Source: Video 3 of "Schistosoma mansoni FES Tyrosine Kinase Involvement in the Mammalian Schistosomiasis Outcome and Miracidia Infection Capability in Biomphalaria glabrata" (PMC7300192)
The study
The authors use RNA interference (dsRNA soaking) against the Smfes gene in several life stages of the blood fluke S. mansoni and test what the kinase does in the parasite and in infection of its hosts.

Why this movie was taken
It is the Smfes-dsRNA group of a behaviour test; companion movies show untreated and GFP-dsRNA (unspecific control) groups. Eggs from infected hamster livers were cultured for seven days with 20 µg/mL dsRNA, washed, and exposed to light so that miracidia (free-swimming larvae) hatched. Miracidia in 1 mL dechlorinated water in a 6-well plate were filmed under a stereomicroscope (10×, 12-megapixel camera, stated 30 frames per second) for 1 min; 70 µL of mucus from the snail Biomphalaria glabrata was then added and filming continued for 1 min. Single view, no fluorescent marker described. No clock, scale bar or mark of mucus addition is visible in the frames supplied; many file frames are duplicates.

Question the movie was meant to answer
How do miracidia from Smfes-dsRNA-treated eggs swim before and after snail mucus is added, and does their path, speed or distribution change or stay the same?

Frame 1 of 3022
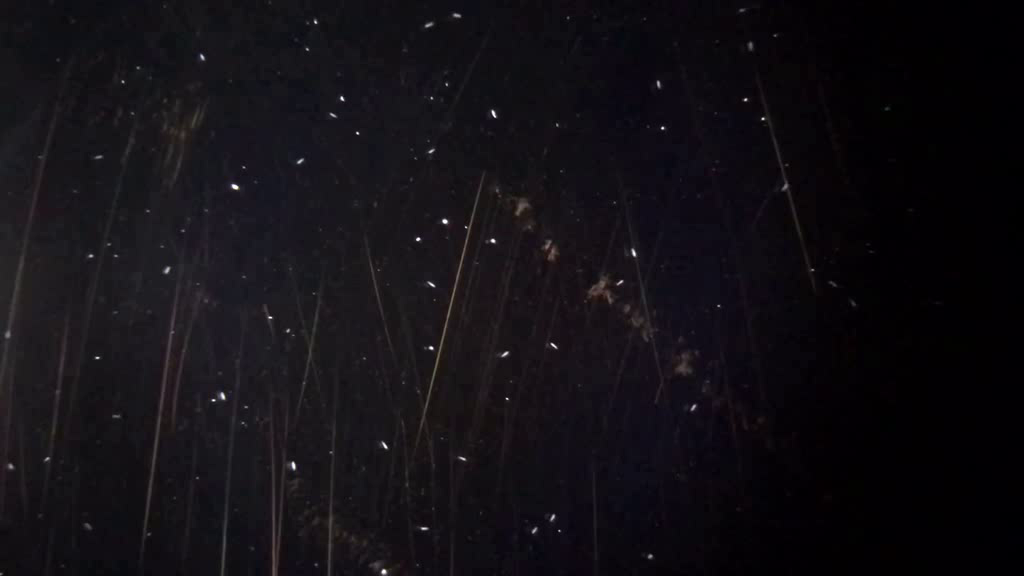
The animals here are miracidia, the free-swimming larvae of *Schistosoma mansoni*, which do not feed and have only hours of stored glycogen to find a snail. Each is a ciliated body roughly 150 µm long, driven by cilia beating on its epidermal plates. A small nervous system links sensory papillae to cilia and body-wall muscle. At the front, the apical papilla (terebratorium) carries sensory endings and gland openings used for attachment and penetration. In other work, snail glycoconjugates make miracidia turn more and often slow down, which holds them near a host. SmFES, a cytoplasmic tyrosine kinase, has been localised to the terebratorium, so it could act in host sensing or invasion. The mucus tests whether larvae from Smfes-dsRNA-treated eggs still respond; the frame cannot show how far the transcript was reduced.

Dozens of larvae, seen by scattered light, are spread through the water, with no dominant cluster. Many look elongated and point in different directions, as expected of independent swimmers before a local cue, presumably the pre-mucus minute. Their elongation may combine body shape with motion blur, so speed cannot be judged yet. The long straight lines are probably scratches on the plastic, not swimming tracks, and the irregular clumps are probably egg or tissue debris.

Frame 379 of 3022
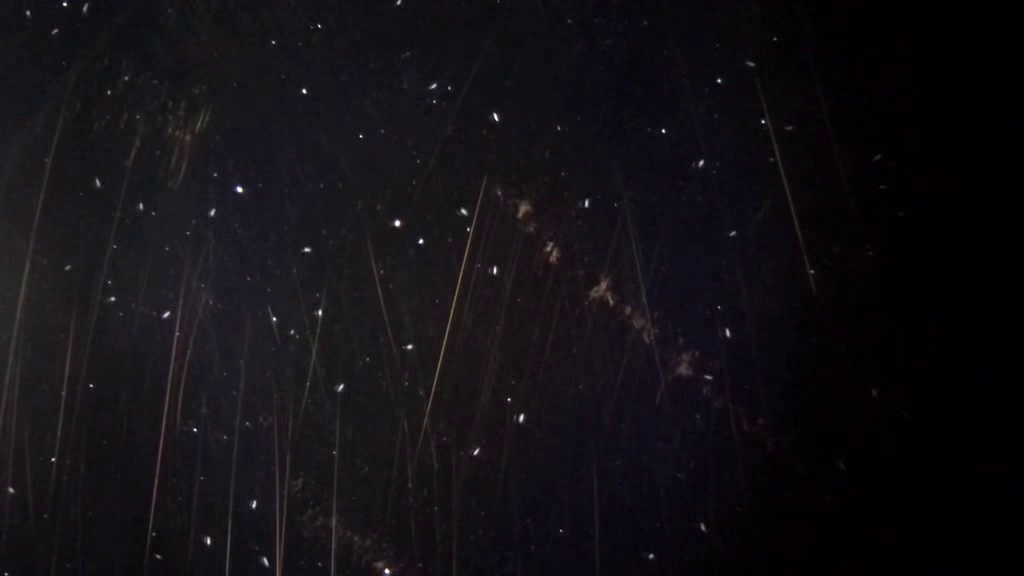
Most larvae are cruising through the water on almost straight paths, the dispersal mode of a miracidium that has not met a host cue. A typical larva covers about two and a half body lengths every six frames and changes heading by only about 5° over twelve frames, and only about one heading change in twenty exceeds 45°. Taking a body as 150 µm, this is roughly 1.6–1.9 mm/s, a little below the 2.2–2.4 mm/s measured for fresh miracidia elsewhere (PMC3040701). The likely engine is ciliary beating on the epidermal plates, with body-wall muscle bending the larva to steer. Paths cross in all directions, so bulk flow is not carrying them. Eggs exposed to *Smfes* dsRNA have therefore yielded vigorous larvae, although knockdown in each animal is unknown.

No lasting cluster or empty zone forms, which fits dispersed searching, presumably still before mucus. A few larvae loop locally, so vigour or search mode varies already.

Not every bright spot is a swimmer. Several compact spots stay fixed, and one near the centre only creeps sideways; these are probably eggs, shells, debris or inactive larvae, and should not be read as a mucus-induced slowdown later.

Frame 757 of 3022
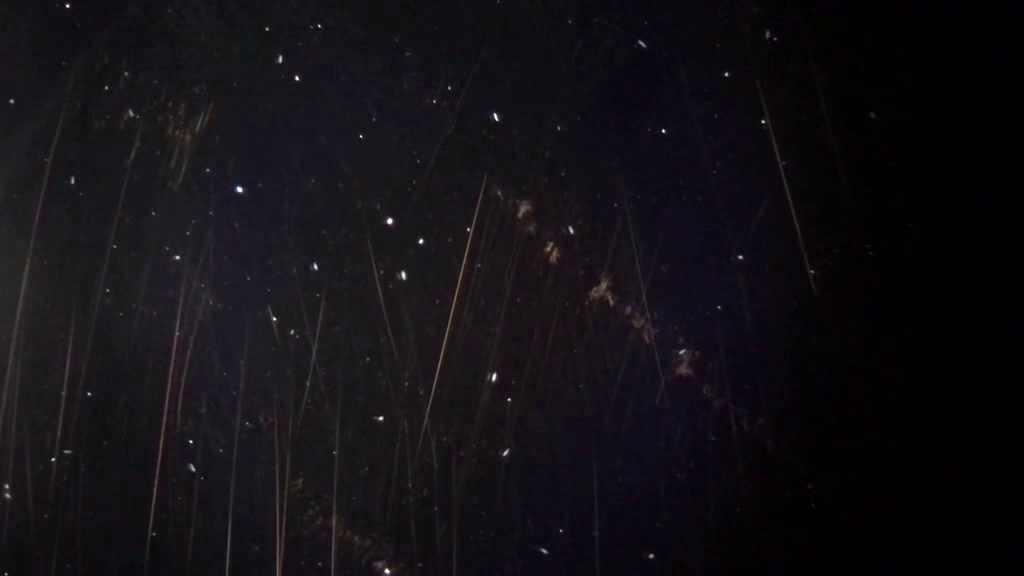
The larvae keep up sustained, dispersed swimming, with no sign yet of a switch to local search. Elongated bodies pass through the middle of the group and are replaced by others, so it nearly empties of swimmers and then regains several, without any of them lingering. Their speed and straightness match the previous interval, so the cilia are not tiring. This steady turnover suggests that the larvae are still spending their glycogen reserve on covering ground, as expected if no host cue has arrived, although the moment of mucus addition is unmarked.

Fewer swimmers are obvious now than at the previous frame. Because those that remain swim as fast as before, larvae moving out of view, out of focus or into the dim side explain this better than a loss of motility.

The compact central body still creeps, about fifty times slower than the swimmers, while its immediate neighbour stays fixed. Several other small bodies across the well creep just as slowly, so a weak circulation of the water probably carries them all; their movement says nothing about SmFES.

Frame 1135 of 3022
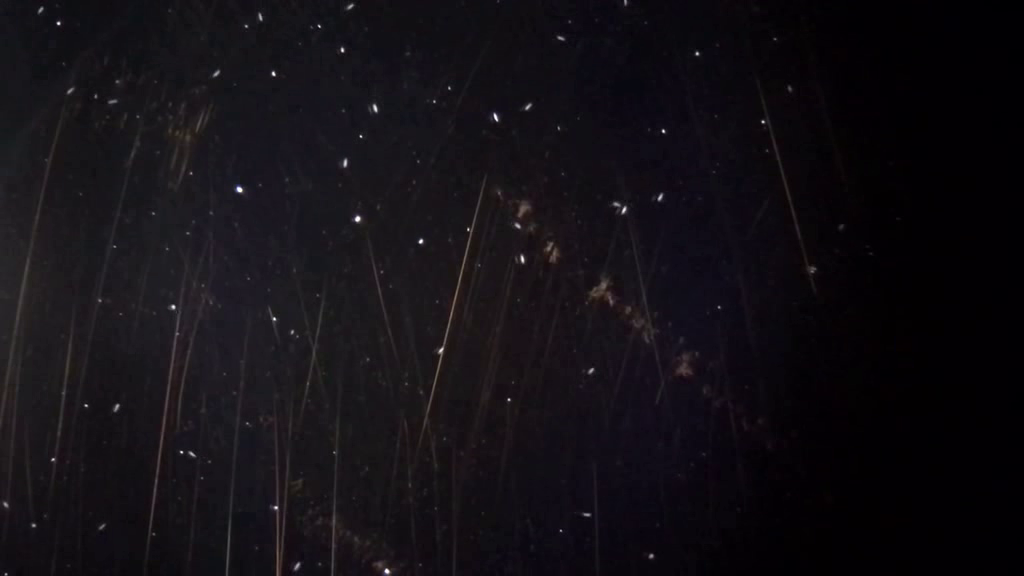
The larvae are still in dispersed, sustained swimming, and their number has recovered from the earlier low. Elongated bodies gather loosely in the lower part of the group, then thin out there while others appear among the egg debris and beyond it. This supports the earlier view that the dip reflected larvae passing out of sight rather than failing cilia. Close pairs, such as two nearly touching near the debris now, look like chance crossings, because earlier ones did not last. Most larvae still run nearly straight at the same speed as at the start, turning only about 4° over twelve frames, so nothing yet holds them in one place as a response to snail mucus might.

The slow central body follows a shallow arc at varying pace, as a particle in gently circulating water would. One elongated body stays fixed throughout, so it is probably an unhatched egg or an inactive larva; an elongated shape alone does not identify a swimmer.

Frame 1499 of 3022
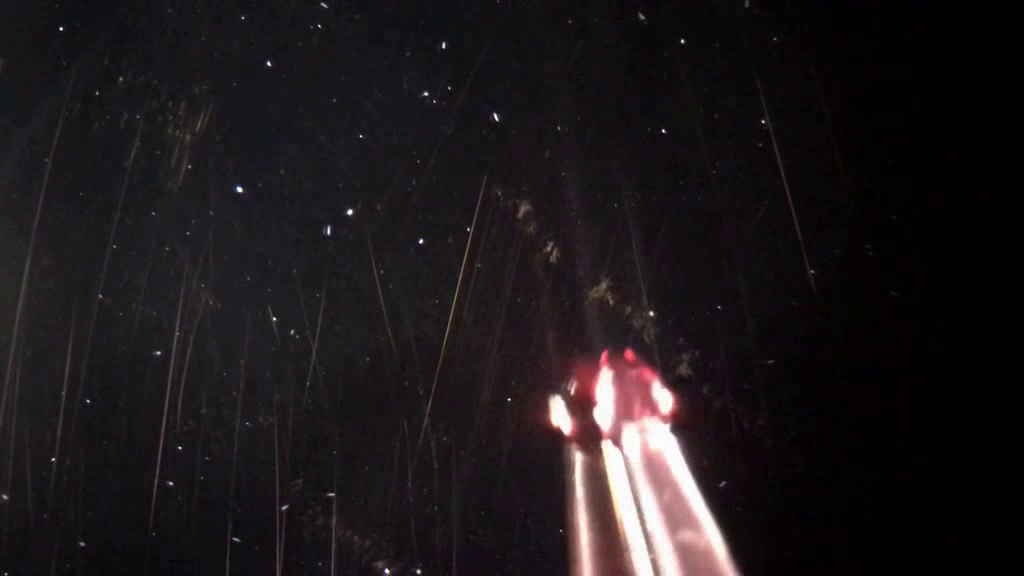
The larvae are about to be offered their first snail cue: a pipette tip now reaches over the lower part of the group, near the halfway point, as expected before mucus addition. At the stated 30 frames per second this is 50 s; at 25 it would be 60 s and the whole file about two minutes, which fits the planned minute before and minute after better. Everything up to here can be treated as the pre-mucus baseline.

Until the tip appears, larvae keep dispersing on nearly straight paths at undiminished speed. Several cross the egg debris together, then most leave without settling, so this passing group was not attraction. Swimmers remain scattered now and none gather at the tip. That is not evidence of a failed response, because mucus glycoconjugates must first enter the water and reach the larvae's sensory endings, and larvae must then alter ciliary beating or bending.

Fewer larvae are obvious, but the decline began before the tip appeared, and its glare may hide some or lower the exposure. Pipetting can also stir the water, so early displacement alone would not show chemosensory behaviour.

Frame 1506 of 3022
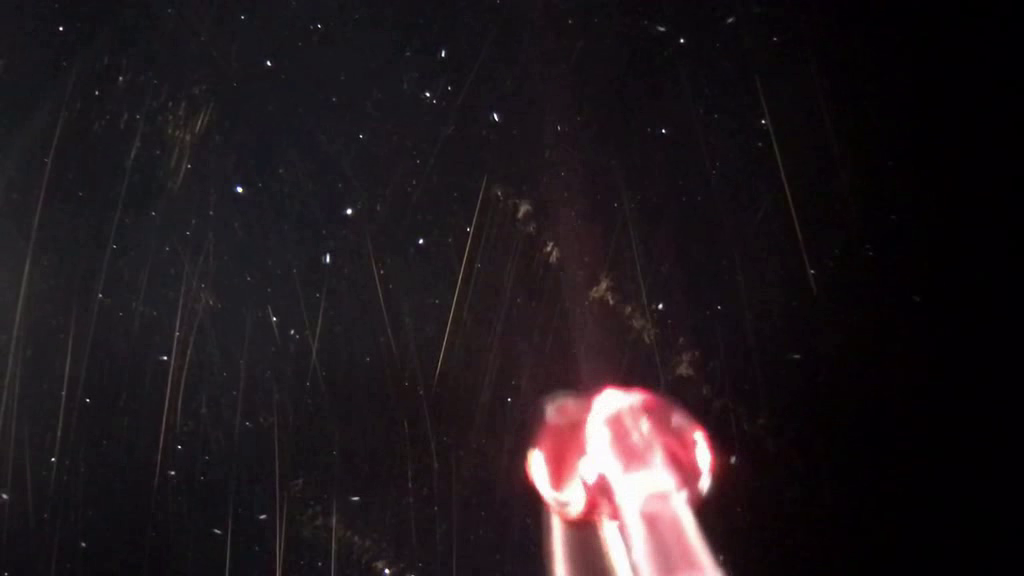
Snail mucus is now being pushed to the mouth of the pipette, and the larvae have not changed behaviour. A tinted bulge swells at the tip within about a quarter of a second, most simply a drop forming there; it has a closed outline and no tint leaves it for the water, so this is preparation rather than delivery. The tint could be haemoglobin from *B. glabrata* haemolymph mixed into the mucus; that is a guess.

This short interval lets some larvae be matched tentatively. Several away from the drop advance a few body lengths, at least one along its own long axis, in differing directions, while fixed bodies nearby hold their places. That fits cilia-driven swimming rather than a current pushed out by the pipette. None converge on the drop, as expected if the glycoconjugates have not reached them. This remains essentially baseline and cannot test SmFES-dependent sensing.

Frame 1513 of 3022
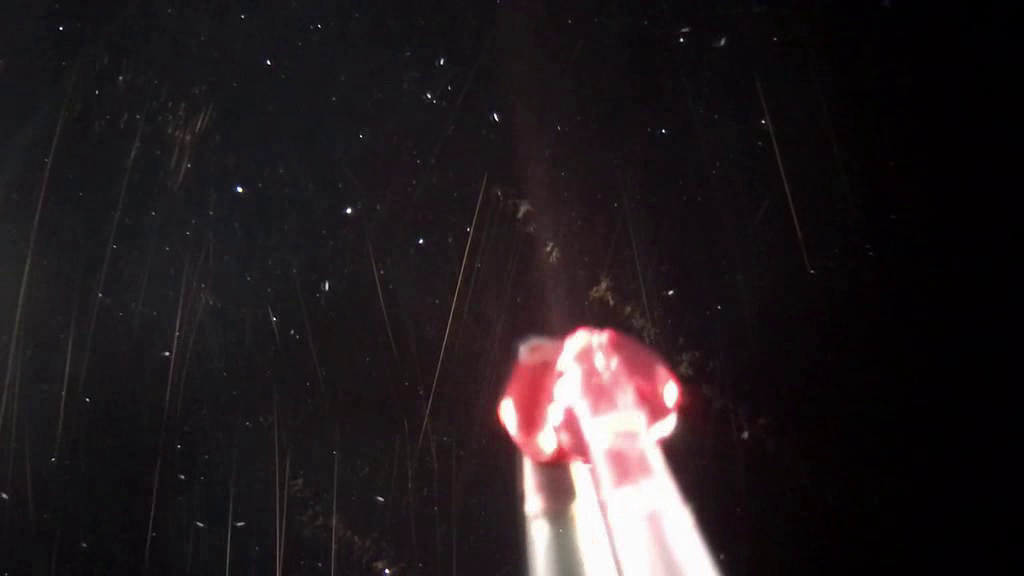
The larvae are still swimming at baseline, because the snail mucus has probably not mixed into their water. The tinted drop keeps its rounded outline and travels with the pipette tip as it moves farther over the field, so it is still hanging from the tip.

Away from the tip, two neighbouring larvae seem to advance in one direction while a third nearby advances the opposite way, and another moves along its own long axis; compact bodies among them stay fixed. Opposed paths fit self-propulsion by epidermal cilia rather than a shared current. If these matches are right, each covers about two to three body lengths in a quarter of a second, or roughly 1–2 mm/s, close to the 2.2–2.4 mm/s reported for fresh miracidia elsewhere (PMC3040701). So *Smfes* dsRNA has not obviously crippled these few swimmers, but their host sensing remains untested.

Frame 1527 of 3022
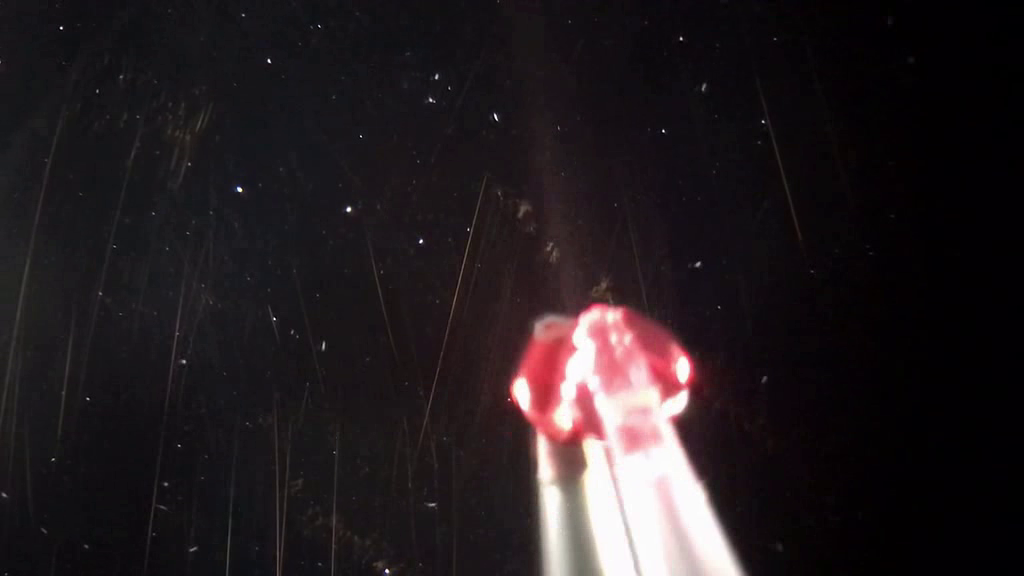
The larvae keep swimming on nearly straight, independent courses, and their host sensing is still untested because the tinted drop stays rounded and attached as the pipette shifts slightly. This supports the previous note's reading that the mucus has formed a drop but has not yet been delivered.

Several larvae can now be followed through intermediate positions. One in the open water travels along its own long axis, another moves away from it at right angles toward the pipette shaft, one beyond the drop runs the opposite way, and a fourth skirts the debris. Compact neighbours stay fixed, so ciliary propulsion explains these paths better than a shared current. The swimmers cover about four to six body lengths in roughly half a second, again about 1–2 mm/s, with similar steps early and late. Repeated frames make that timing approximate. One swimmer heading toward the shaft is not attraction, because others pass or diverge. One larva seems slower, so individual vigour probably varies already before the cue.

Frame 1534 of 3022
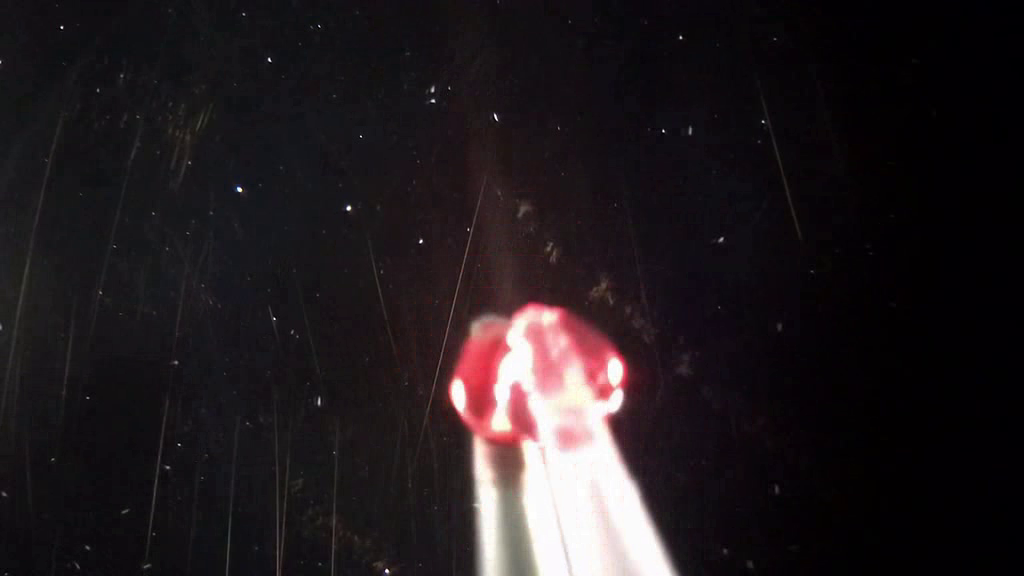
The larvae keep cruising on independent, nearly straight courses. The rounded drop of presumed mucus shifts sideways with the pipette tip, and no tint spreads into the water, so their chemical environment has probably not changed and SmFES-dependent host sensing is still untested.

In the open water, one larva swims along its own long axis. Beyond the drop, one heads toward the pipette side while two others move away, and compact bodies nearby stay fixed. The faster larvae cover about three body lengths in a quarter of a second, the same cruising pace they have kept since the start, while a few go at about a third of it. This is what steady ciliary beating gives without a turning or slowing response; a speed in mm/s stays approximate because there is no scale bar and the true frame rate is uncertain.

None of these larvae reorients toward the drop. The debris beside it has only been uncovered by the moving pipette.

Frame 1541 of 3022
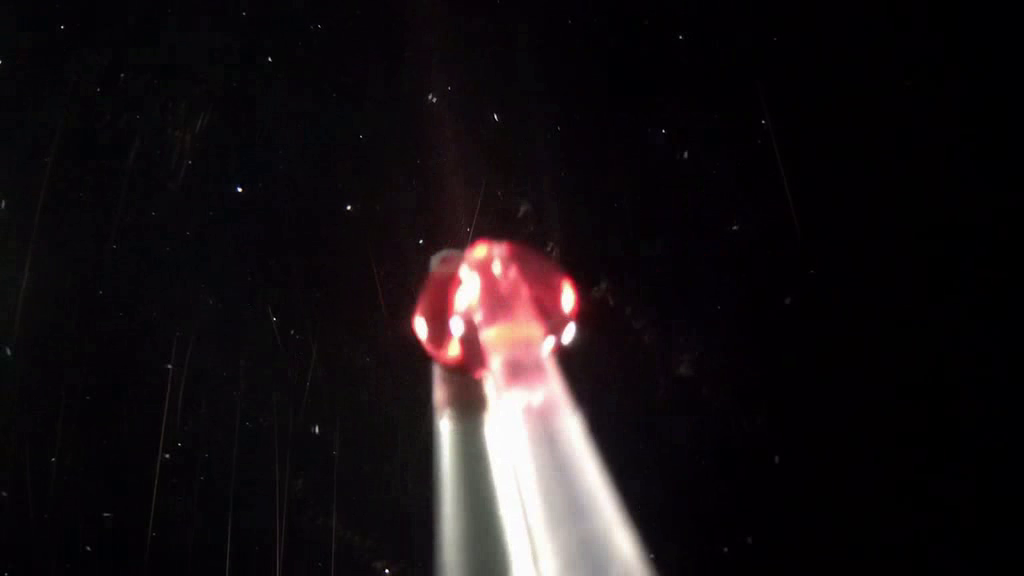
The larvae continue their ciliary cruising and still show no response to snail cue, probably because the mucus has not reached them. The presumed mucus drop stays rounded on the pipette as it moves farther over the field, and the faint haze ahead of it shifts with it, so that haze is more likely glare than mucus spreading through the water.

One larva beside the shaft appears to advance along its long axis. Beyond the drop, at least one travels the same way while others take the opposite or an oblique course, and compact bodies nearby hold their places. These opposed paths argue against a shared current. The steps are about two to three body lengths, the usual cruising pace.

Fewer larvae stand out because the whole image has darkened, so this is not evidence of lost motility. SmFES-dependent host sensing remains untested.

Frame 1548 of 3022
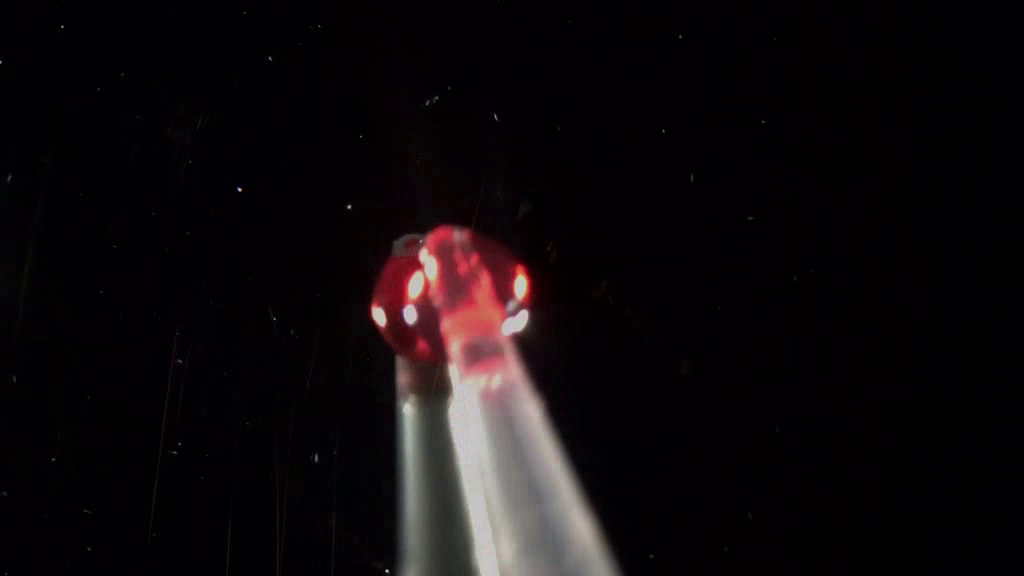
The larvae keep cruising on cilia in differing directions, and nothing suggests that snail cue has reached them. The presumed mucus drop moves sideways with the pipette tip but keeps its rounded outline, and no tint trails into the water it leaves behind.

On the far side of the drop, several larvae seem to advance roughly parallel to the pipette, while at least one runs the opposite way. Near the opposite edge of the group, two others also appear to part in opposed directions. Compact bodies among them stay fixed, including one that the pipette tip now overlaps, so the moving tip is not dragging the water enough to explain these paths.

The tentative steps are again about two to three body lengths, matching the last interval, so there is no sign of slowing. The image has dimmed further, so the fewer visible larvae do not indicate lost motility. Host sensing after *Smfes* dsRNA remains untested.

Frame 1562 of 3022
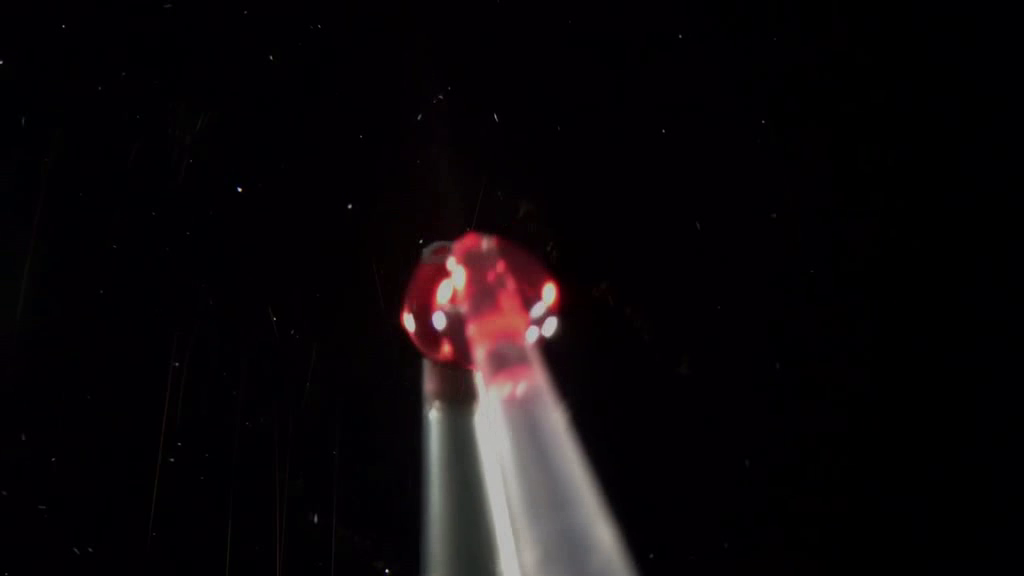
The larvae are still swimming independently, and their chemical environment has probably not changed. The presumed mucus drop stays rounded as the pipette swings sideways and slightly back, leaving no tint in the water it has vacated. The two shafts that meet at the drop could be one pipette and its reflection in the water surface, which would put the drop just above the larvae's water, but contact cannot be judged.

Ahead of the drop, a tight group of larvae seems to part: one moves a little toward the drop while the others move away. On the far side, one larva runs roughly parallel to the pipette and another heads outward. An elongated body beside the parting group keeps its place, so cilia-driven swimming fits better than a shared current. The single approach is not attraction, and the compact body now beside the tip was only uncovered by its movement. Host sensing after *Smfes* dsRNA remains untested.

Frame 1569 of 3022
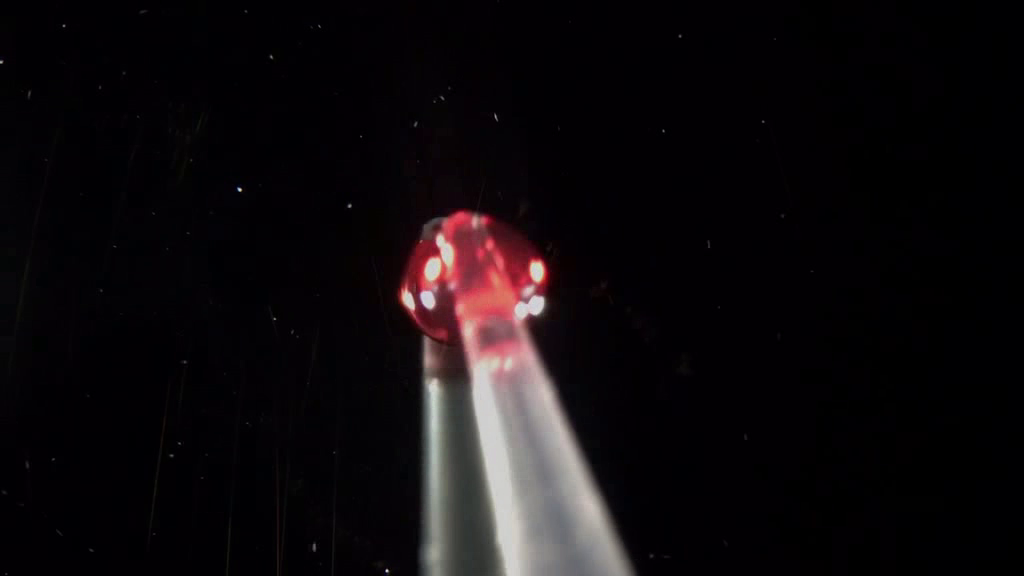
The larvae keep cruising on independent courses, and the presumed mucus has probably still not reached them. The drop advances farther over the field with the pipette tip but keeps its rounded outline, and no tint streams from its edge or stays in the water behind it. The two converging shafts overlap slightly more. If one is a reflection, as suggested earlier, the tip may be descending toward the surface, though a change in tilt would look similar.

On the far side of the drop, one larva advances about two to three body lengths, roughly along its own long axis and toward the pipette side, while another farther back seems to travel the opposite way. Compact bodies between and beyond them stay fixed, so ciliary propulsion again explains these paths better than stirring. The steps resemble those of earlier intervals, giving no sign of slowing or tighter turning. *Smfes* dsRNA has left these larvae able to swim; their host sensing remains untested.

